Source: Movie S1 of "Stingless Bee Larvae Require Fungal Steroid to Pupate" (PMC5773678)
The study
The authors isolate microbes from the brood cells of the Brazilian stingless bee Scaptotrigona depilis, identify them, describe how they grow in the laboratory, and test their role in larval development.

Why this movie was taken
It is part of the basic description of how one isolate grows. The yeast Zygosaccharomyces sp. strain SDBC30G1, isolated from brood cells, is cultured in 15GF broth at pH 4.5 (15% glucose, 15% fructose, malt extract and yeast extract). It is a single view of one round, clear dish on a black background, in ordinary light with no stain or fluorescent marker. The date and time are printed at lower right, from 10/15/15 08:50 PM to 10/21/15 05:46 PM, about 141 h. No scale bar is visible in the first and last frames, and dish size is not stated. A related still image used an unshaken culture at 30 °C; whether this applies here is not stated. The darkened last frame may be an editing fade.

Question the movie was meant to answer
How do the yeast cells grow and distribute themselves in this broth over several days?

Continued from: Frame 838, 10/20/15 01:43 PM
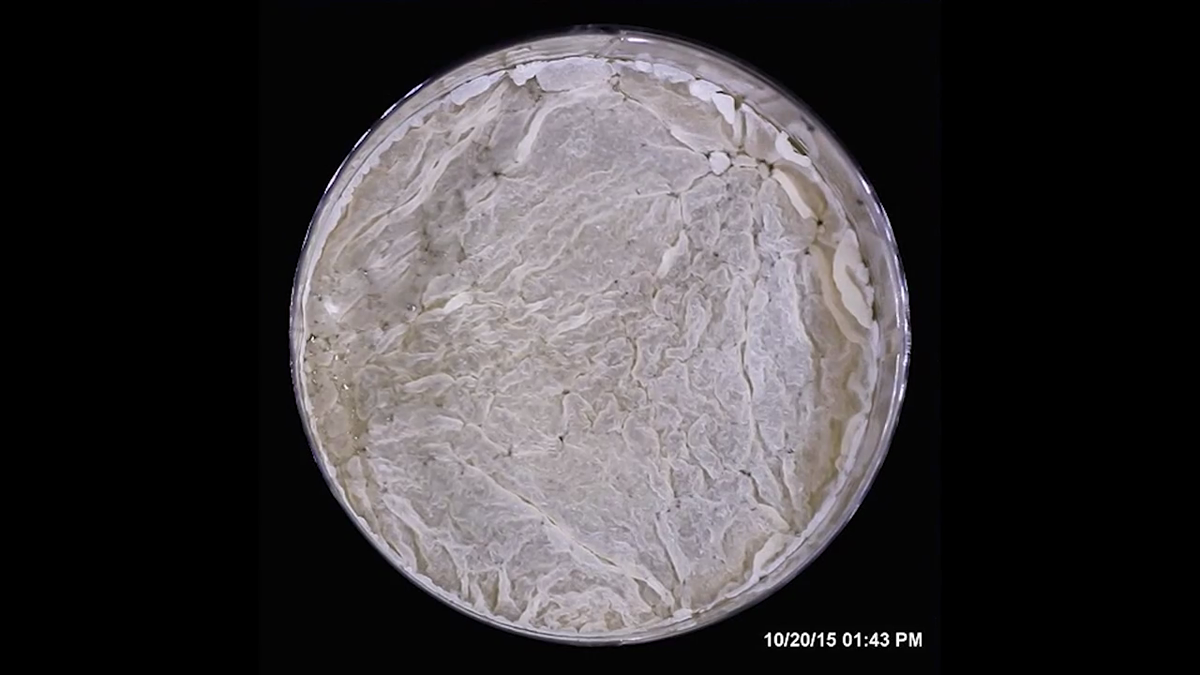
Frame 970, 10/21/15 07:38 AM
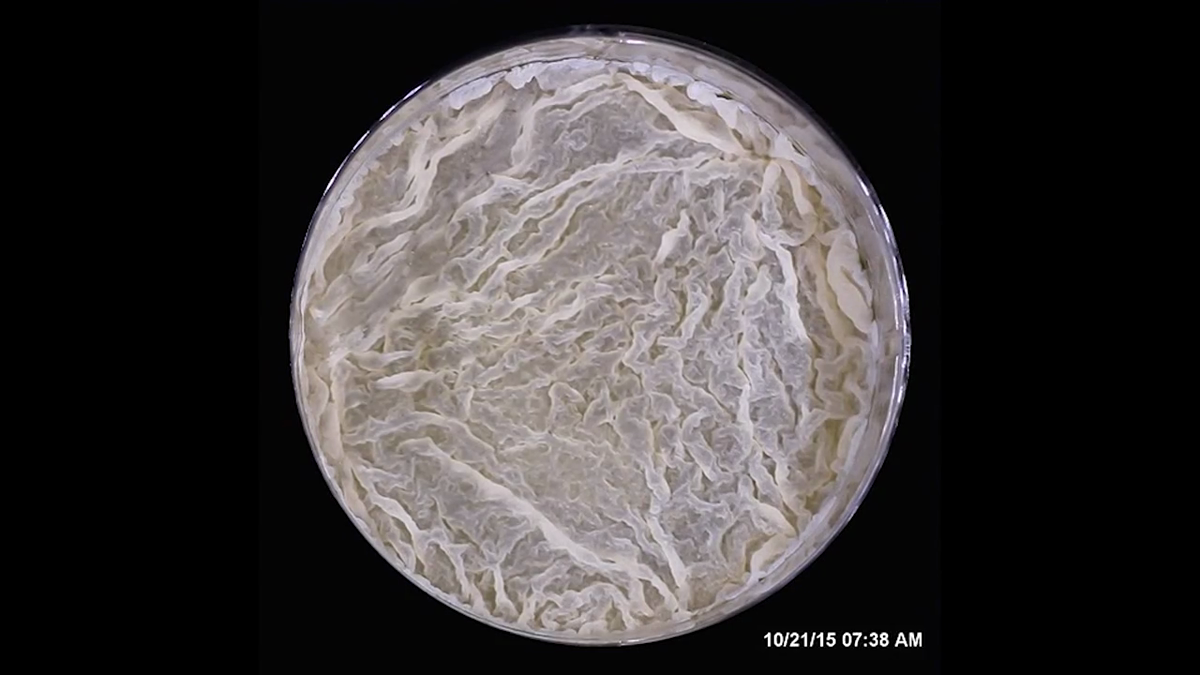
The yeast is still adding film mass with no free surface left, so the excess area goes into deeper folds. Most large ridges, including the long diagonal ones, stay in place while they broaden and steepen, and shorter wrinkles fill the central areas between them. This is typical of a compressed sheet, in which an existing bend gives way more easily than flat film. Relief increases through the whole interval, so growth has probably not stopped.

The film also seals its weak points. It squeezes the pale clump trapped in the far-wall seam until it is barely distinguishable by about 11 PM, most dark pores close, and the glinting, gappy patch by the wall of origin becomes continuous and then folded. Drying should instead reopen gaps, and CO2 alone would more likely raise rounded blisters than these connected ridges, though it may lift some.

Cells on the ridges probably keep access to oxygen, while those below depend more on fermentation. In some other microbial films, wrinkling improves oxygen supply; this movie does not test that.

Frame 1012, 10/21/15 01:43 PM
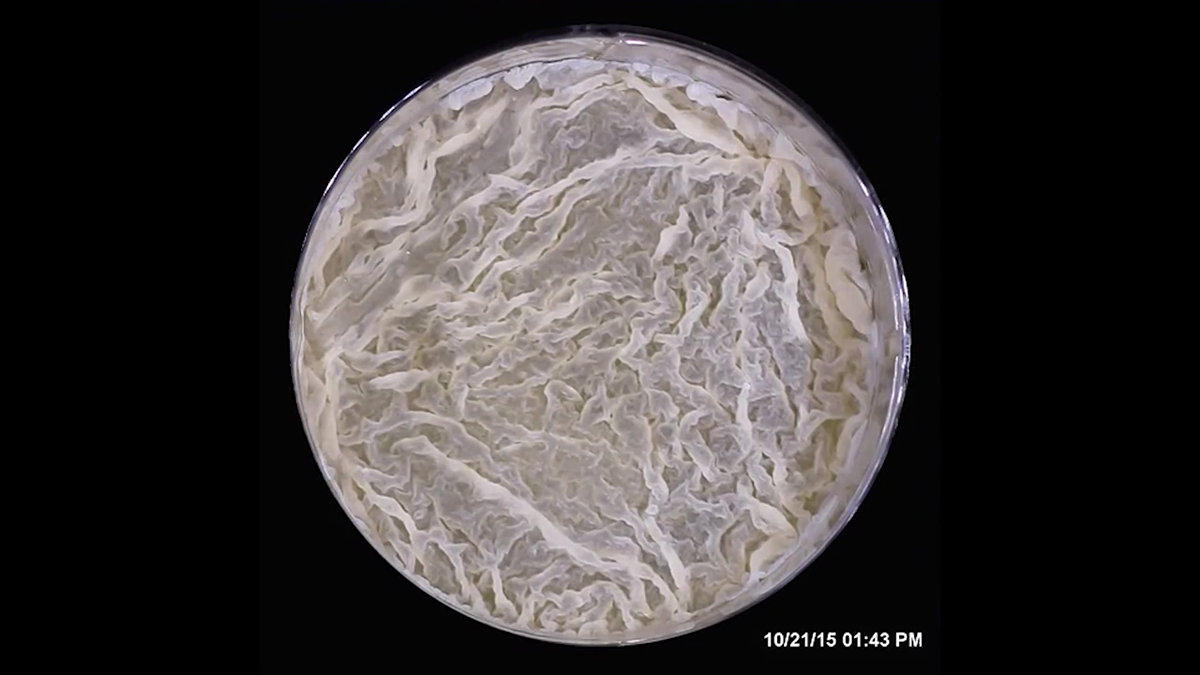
The yeast film is still wrinkling, but slowly and within a fold pattern that is now largely set. The major ridges keep their positions over these six hours, while shorter folds between them sharpen and the hollows they enclose become more distinct. The clearest gain is in the formerly smoother areas among the long ridges, where faint undulations gradually become connected folds. Compression therefore seems to be reaching the less-buckled parts of the sheet, probably as cells still bud and the wall blocks outward spread. The final brightening is partly a lighting change, so it does not by itself show thickening.

The modest change fits either slower growth or growth that adds thickness more than area; this top view cannot separate them. With so much sugar supplied at the start, oxygen, nitrogen or accumulated ethanol would probably limit the cells before sugar does. No broad tear or rounded blister appears, so the film remains cohesive, with no sign of large-scale gas lifting.

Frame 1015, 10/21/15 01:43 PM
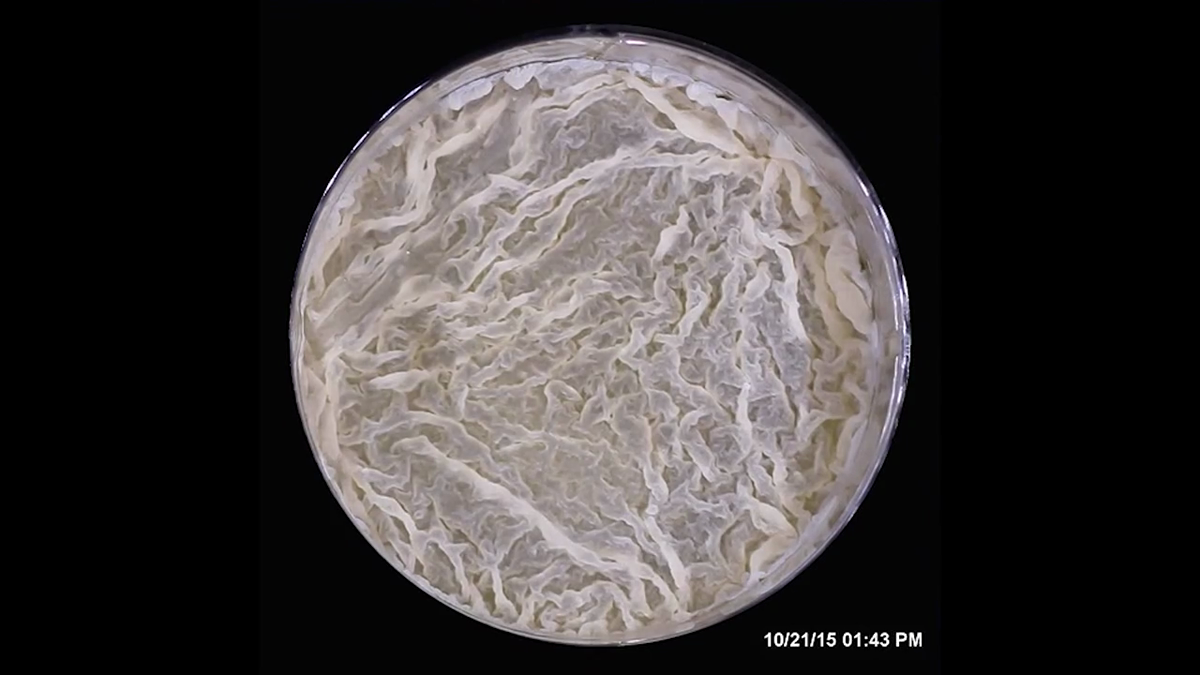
The yeast film shows no change here, and none could be expected: the printed clock reads 01:43 PM in both frames, so little or no culture time has passed. Every ridge, hollow and small dark pore I can follow in the central and wall-side folds keeps its shape and position. This stillness therefore cannot be read as the yeast having stopped budding or the film having reached its final form; the slow sharpening of folds over the preceding hours remains the better guide to its growth.

The match is still useful as a check, because it shows how little the fold pattern varies when no time passes. The earlier gains in relief between the long ridges are thus more likely to be real buckling of a crowded, cohesive sheet, although lighting shifts over those hours remain a separate caution.

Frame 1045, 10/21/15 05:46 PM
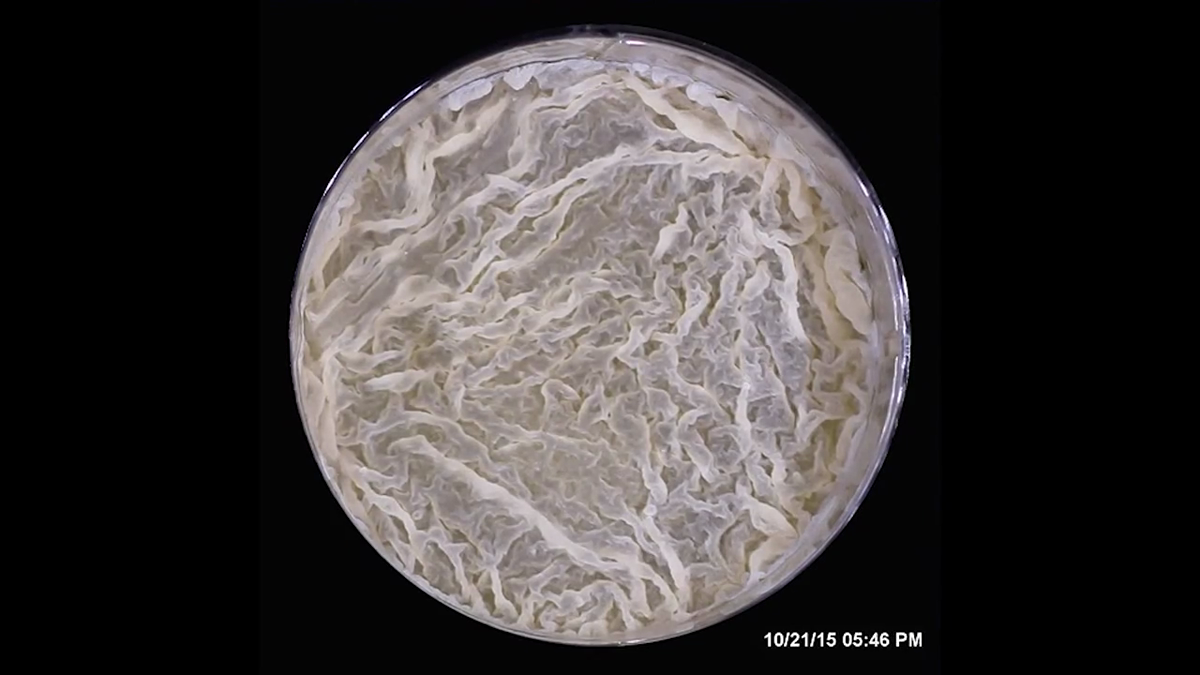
The yeast film is still deforming slowly within a fold pattern whose main lines are set. The long ridges, the wall-side folds and the grooves beside them all remain recognisable, but over these four hours neighbouring parts of the sheet shift relative to one another by about 0.2% of the dish width. That is small, yet about ten times the difference between the two views taken at the same clock time, and per hour it is about four fifths of the rate over the preceding six hours. The sheet has therefore slowed but not stopped, probably because cells still add area that the folds take up; relaxing stress or gas below could also move it. The short wrinkles look slightly crisper by the end, but that change is no larger than the variation between views with no time between them. Limited oxygen or nitrogen, or accumulated ethanol, could be slowing the cells, though the movie tests none of these.

The sheet shows no tearing, broad blistering or reopened gaps, so cell-to-cell adhesion or matrix probably still holds it together. Over six days, this isolate's visible growth has come mainly from cohesive floating clumps that merged, covered the surface and then wrinkled against the wall. Growth below the film remains hidden.

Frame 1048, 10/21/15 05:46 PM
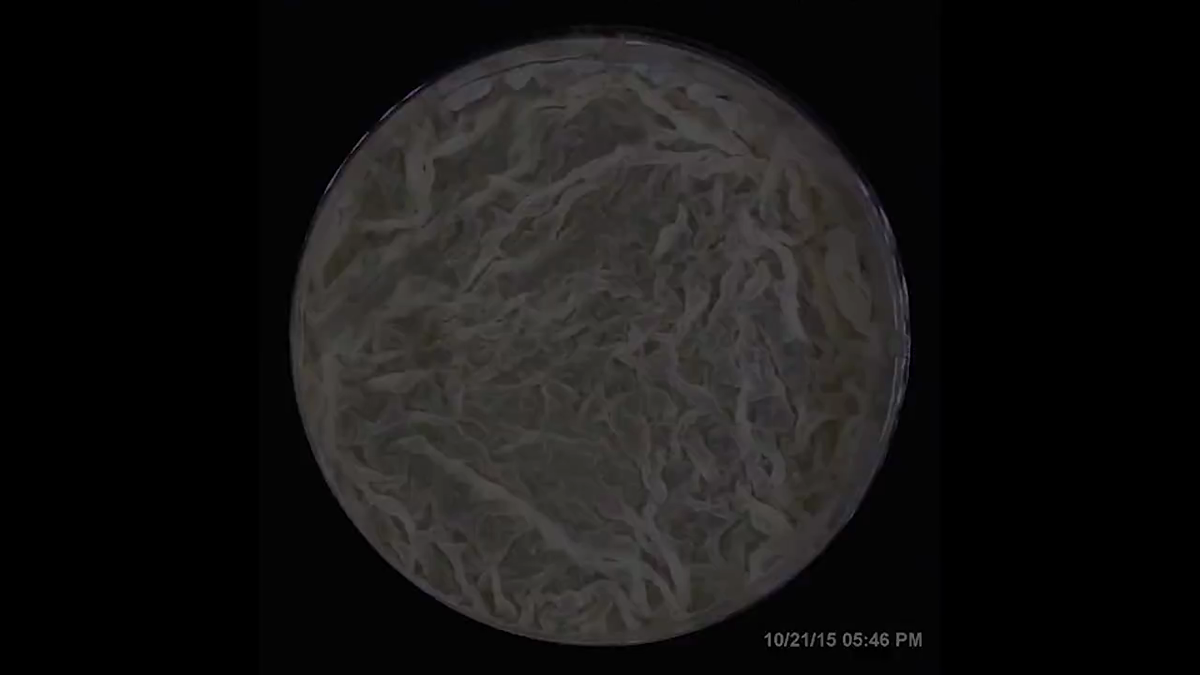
The yeast film does not change here: the clock stays at 05:46 PM, and every long ridge, wall-side fold and seam that can still be followed keeps its place. The printed clock dims along with the culture, so the darkening is an editing fade, not pigment, cell death or a collapsing film. The short wrinkles that seem to soften are lost to the fade too, so they are no sign that compression in the sheet has relaxed.

The movie therefore ends with a continuous, folded film, but not with evidence that growth is finished. Folding had slowed over the preceding hours, which fits a crowded population probably limited by oxygen, nitrogen or ethanol, yet cells could still be budding into thickness. Separating these would need cell counts or a side view, which would also show whether yeast has settled beneath the film.

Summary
*Zygosaccharomyces* SDBC30G1 builds a cohesive floating film, probably because daughter cells stay attached where air and sugar broth meet. Little is visible for about half a day, consistent with lag and early doublings below detection. Small clumps become visible on 10/16, one of them against the wall, where it thickens into a patch that evening. By 02:54 AM on 10/18 (54 h), granules are merging into a pale raft. The raft expands from within, at 5 to 6% of area per hour (doubling in 12 to 13 h) from about 61 to 87 h, while its front pushes floating clumps ahead. Two rafts join around 1 AM on 10/19 (about 76 h), and much of the front reaches the far wall that afternoon and evening, as expansion slows. With little free surface left, the film buckles: folds start in the second raft at about 10 PM (97 h), cover most of the sheet by about 6 AM on 10/20 (105 h), and deepen from about 9 AM as the last gaps close. On 10/21 the folds are still shifting, more and more slowly. Oxygen, nitrogen or ethanol may limit the late film, but none was measured. The last darkening is an editing fade.

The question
The movie answers the question partly. It is clear for visible distribution: the yeast forms scattered clumps and a wall-side raft (02:54 AM, 10/18), spreads and merges at the surface (12:22 PM, 10/19), and ends as a continuous wrinkled film (01:43 PM, 10/21). Drifting clumps, their shadows and folding support flotation, but its cause is not shown: water-repellent walls, trapped CO2, stored lipid and the dense broth are all possible. The movie gives area growth of the film, but not cell number or thickness, and the first frame's haze cannot serve as a cell count. Once covered, the broth is hidden, so suspended cells or sediment could be missed. With one dish and no uninoculated control, repeatability and identity of the growth remain untested.

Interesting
1. Raft interior landmarks spread apart at a nearly constant rate, while the front speeds up 1.7-fold before it meets the far wall. This suggests budding throughout the layer rather than only at its edge. I am confident of the stretching, moderately of its cause. Surface beads would map the stretch, and bud counts from edge and interior would test where cells divide.

2. Folds follow confinement, deepen once gaps close and then largely keep their positions, suggesting growth-driven buckling of an adhesive sheet. I am fairly confident, though CO2 lift may contribute. Cutting the film should release compression; wider dishes should delay folding. Related brood-cell yeasts form pseudohyphae [PMC10450959], so microscopy of the film would show whether chains of cells hold it together. Deleting a *FLO11*-like gene, if present, would test adhesion, and oxygen microsensors would test whether ridges matter for respiration.

3. Separate masses enlarge on the rim, and film later covers much of the wall above the broth. The yeast may colonise wet surfaces as well as liquid, which might help it spread over brood-cell food and walls. I am moderately confident of colonisation, but its role in nests is a guess. Sampling rim masses, comparing dry and wet walls, and imaging brood cells would test this.

